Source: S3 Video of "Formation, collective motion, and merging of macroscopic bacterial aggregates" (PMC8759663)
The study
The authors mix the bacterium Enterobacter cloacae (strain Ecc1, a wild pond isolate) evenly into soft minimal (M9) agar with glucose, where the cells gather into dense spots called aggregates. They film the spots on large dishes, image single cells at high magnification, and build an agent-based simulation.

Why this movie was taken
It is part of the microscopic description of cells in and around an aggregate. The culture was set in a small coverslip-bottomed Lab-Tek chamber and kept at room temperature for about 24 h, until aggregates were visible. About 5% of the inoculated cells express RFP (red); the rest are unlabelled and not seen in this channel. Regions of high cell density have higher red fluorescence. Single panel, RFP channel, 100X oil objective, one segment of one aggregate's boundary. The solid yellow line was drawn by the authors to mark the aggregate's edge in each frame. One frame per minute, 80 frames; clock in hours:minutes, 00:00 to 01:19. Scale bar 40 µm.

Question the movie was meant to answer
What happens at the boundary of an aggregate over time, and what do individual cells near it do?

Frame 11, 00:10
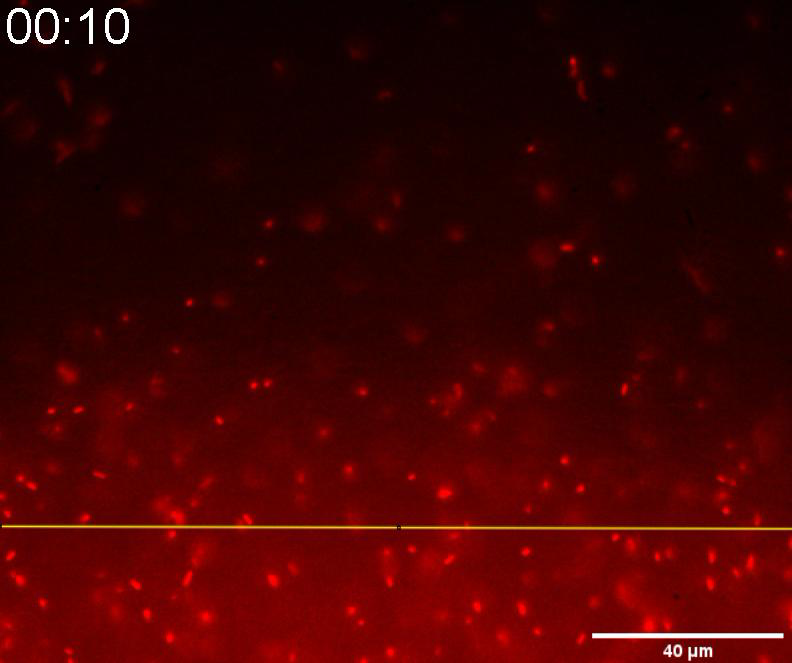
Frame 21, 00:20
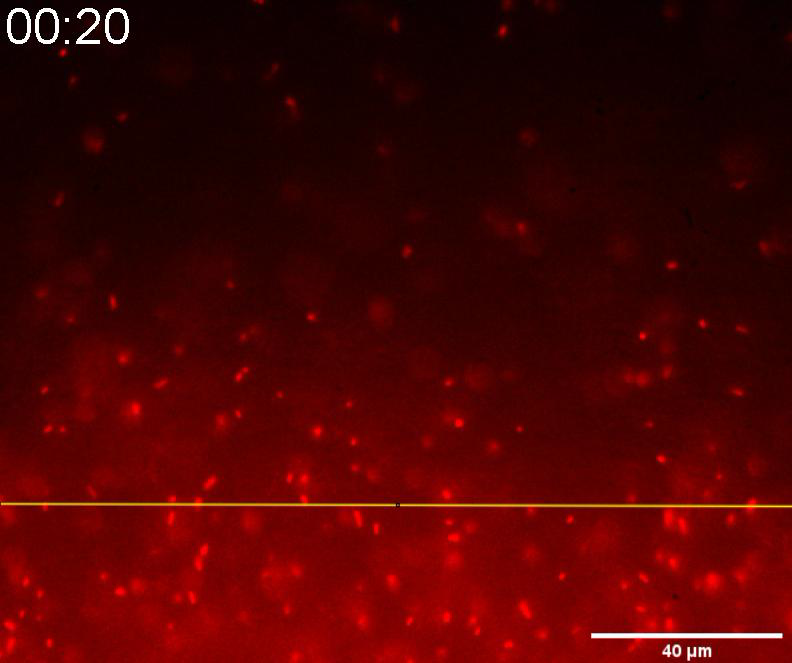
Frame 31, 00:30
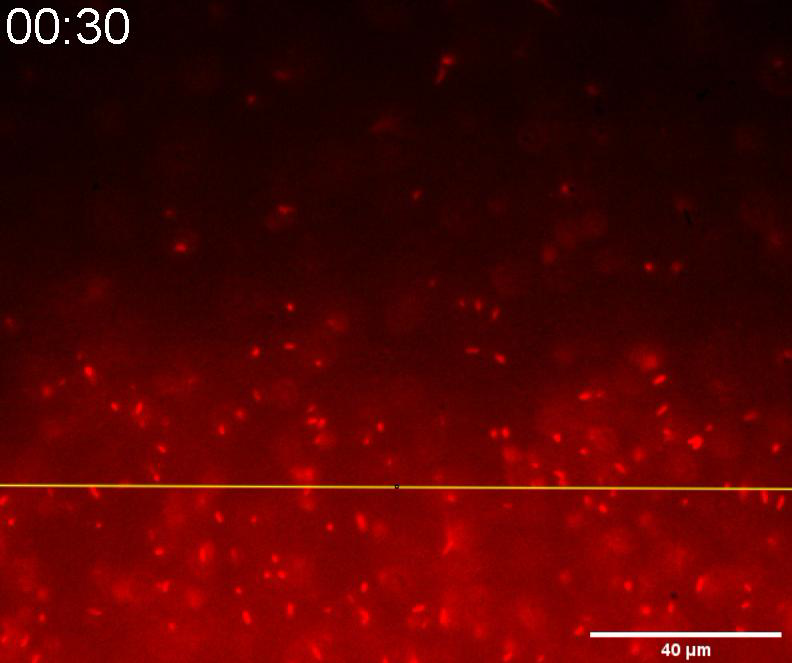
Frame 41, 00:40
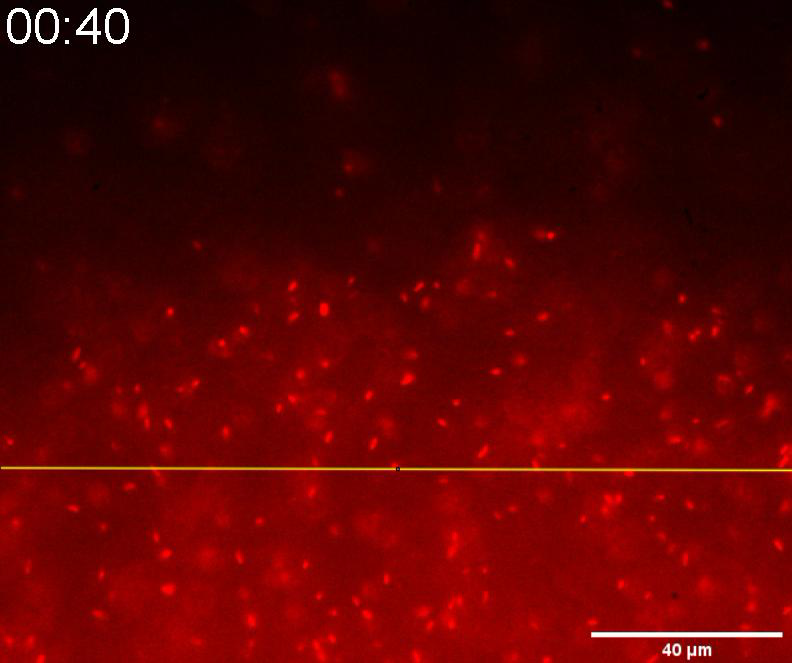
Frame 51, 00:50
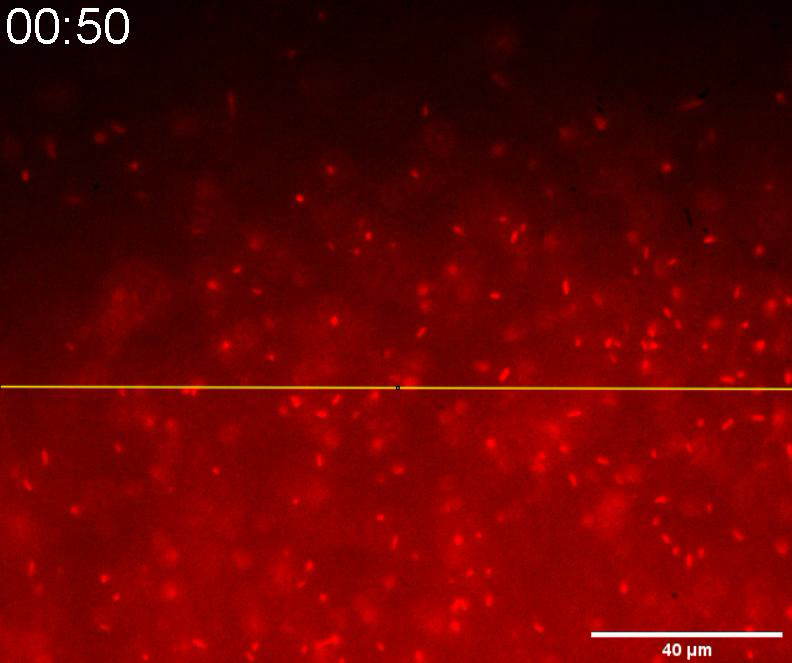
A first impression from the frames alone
Stops last tens of minutes, far longer than ordinary pore trapping. Frames: some RFP cells hold for 30 to 40 minutes, and cells held at least eight minutes mostly blur in place and seldom vanish abruptly; brief stops also occur (00:17 to 00:20). Established knowledge: swimming bacteria in porous media are usually trapped for seconds to tens of seconds. Inference: there may be two kinds of stop, a short mesh trap and a near-permanent arrest by adhesion, dead-end pores or a switched-off motor. A held rod that turned in place at 00:37 hints that some still generate force, though passive jostling is possible.

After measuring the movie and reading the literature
Cells in the crowded zone rarely restart
Bacteria that stop ahead of the crowded zone usually leave within a minute or two, while those inside it were rarely seen to leave; the 30-40 minute stop lengths seen by eye mostly show how long a still cell stays in focus.

What cannot be settled comes first. Nothing here tests why the cells stop, and focus drift cuts every long stop short, so the proposed test for two time scales cannot be run on true durations.

The observation itself holds. I followed 469 spots held for at least eight minutes, up to 55 minutes; scrambled frame order gave a maximum of 22. Brief stops are also real, recurring at one minute several times more often than chance.

'Thirty to forty minutes' is mainly optical. Over 380 long tracks, a held cell sharpens for about eleven minutes and blurs for about as long, like a still cell drifting through the focal plane. Of 20 bright-ended tracks lasting 15 minutes or more, none vanished abruptly, against 123 of 166 brief ones. The real holds are longer.

Place matters. Soon after appearing, cells ahead of the frozen zone leave at 0.45 per minute (73 leaves, 140 tracks), those inside at 0.10 (46 leaves, 318 tracks). The frozen zone reaches ahead of the authors' line, so 402 of 469 long holds began inside it, including many that look 'outside'. The rule is not strict: 67 began ahead and nine stayed ahead throughout. Leaving also falls with age in dark surroundings, so a minority of long-held cells outside, or one broad distribution, is not excluded.

The receding-edge movie agrees, without single-cell tracks. Its interior keeps a texture correlation of 0.80 after an hour while the boundary retreats as a narrow front; rows the edge vacates drop to 0.2, so camera pattern is not the cause.

The paper reports arrest and shows it over ten seconds. Its simulation assumes 33 minutes, for lack of data, and varies this only two-fold. In bright surroundings I count 1 leave in 3,328 cell-minutes where about 96 are predicted; looser cut-offs give 5 and 34. The interior rate therefore looks at least about three-fold too fast in the model, perhaps far more. In dark surroundings the counts (16 to 52 against 26) do not conflict with it. This rests on one advancing edge.

Gel trapping in other bacteria lasts seconds to tens of seconds. The nearest parallel for the crowded zone is the oxygen-starved immotile core of E. coli droplets; a secreted signal, wedging and adhesion also remain. Focus-locked z-stacks with an oxygen reporter would decide whether interior cells ever restart.

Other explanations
1. True stop time is 30-40 min. Against: symmetric sharpening and defocus, few abrupt losses, S4 interior frozen beyond an hour. 5%.
2. One continuous broad distribution of gel trapping. Not excluded: the pooled long end is cut by focus, and leaving falls with age both inside and ahead. Against: the 4-fold difference by place. 20%.
3. Two intrinsic cell types, with a few non-motile cells at any place. The 9 holds wholly ahead fit this; abrupt arrivals then holds (39/76) argue against it for most. 5% as the main account.
Causes, if the best description holds (judgements, none tested): oxygen loss 40% (E. coli precedent; named in S3 Appendix); secreted signal 25% (the model's rule); wedging between neighbours or clogged pores 20% (authors argue against it); adhesion or other 15%.

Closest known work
Nearest: PMC8759663 (opened, source): same immotile zone and transient arrest; duration assumed. What is left as new is a measured limit on leaving.
PMC12541401 (opened): E. coli in droplets, immotile core and motile shell from oxygen loss; liquid, other species, oxygen measured.
PMC6502825 (opened): E. coli in porous gel, traps ~0.4-40 s, power-law tail.
PMC12205082 (opened): P. putida in 0.25-0.3% agar, mean immobile dwell 2.07 and 3.63 s.
PMC13188907 (opened): P. aeruginosa pauses in soft agar, exponential; one example ~30 s.
PMC6002128 (opened): engineered E. coli with motility suppressed at high density.
PMC6448878 (opened): same group of strains in 0.26% agar; no stop durations in the passages returned.

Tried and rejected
Dropped from my first report: the 50-fold contrast (extreme bins) and 'at least ten-fold too short' (depends on cut-off). Phase-correlation drift disagreed with spot drift and was not used. Raw survival curves mix swimmers, chance pairs and focus loss. Bleaching or haze alone rejected: width grows and the rise mirrors the fall, though integrated light also changes, so haze may add. The rod turn at 00:37 was not tested. Two-time-scale test on true stop lengths cannot be run, because focus truncates them.

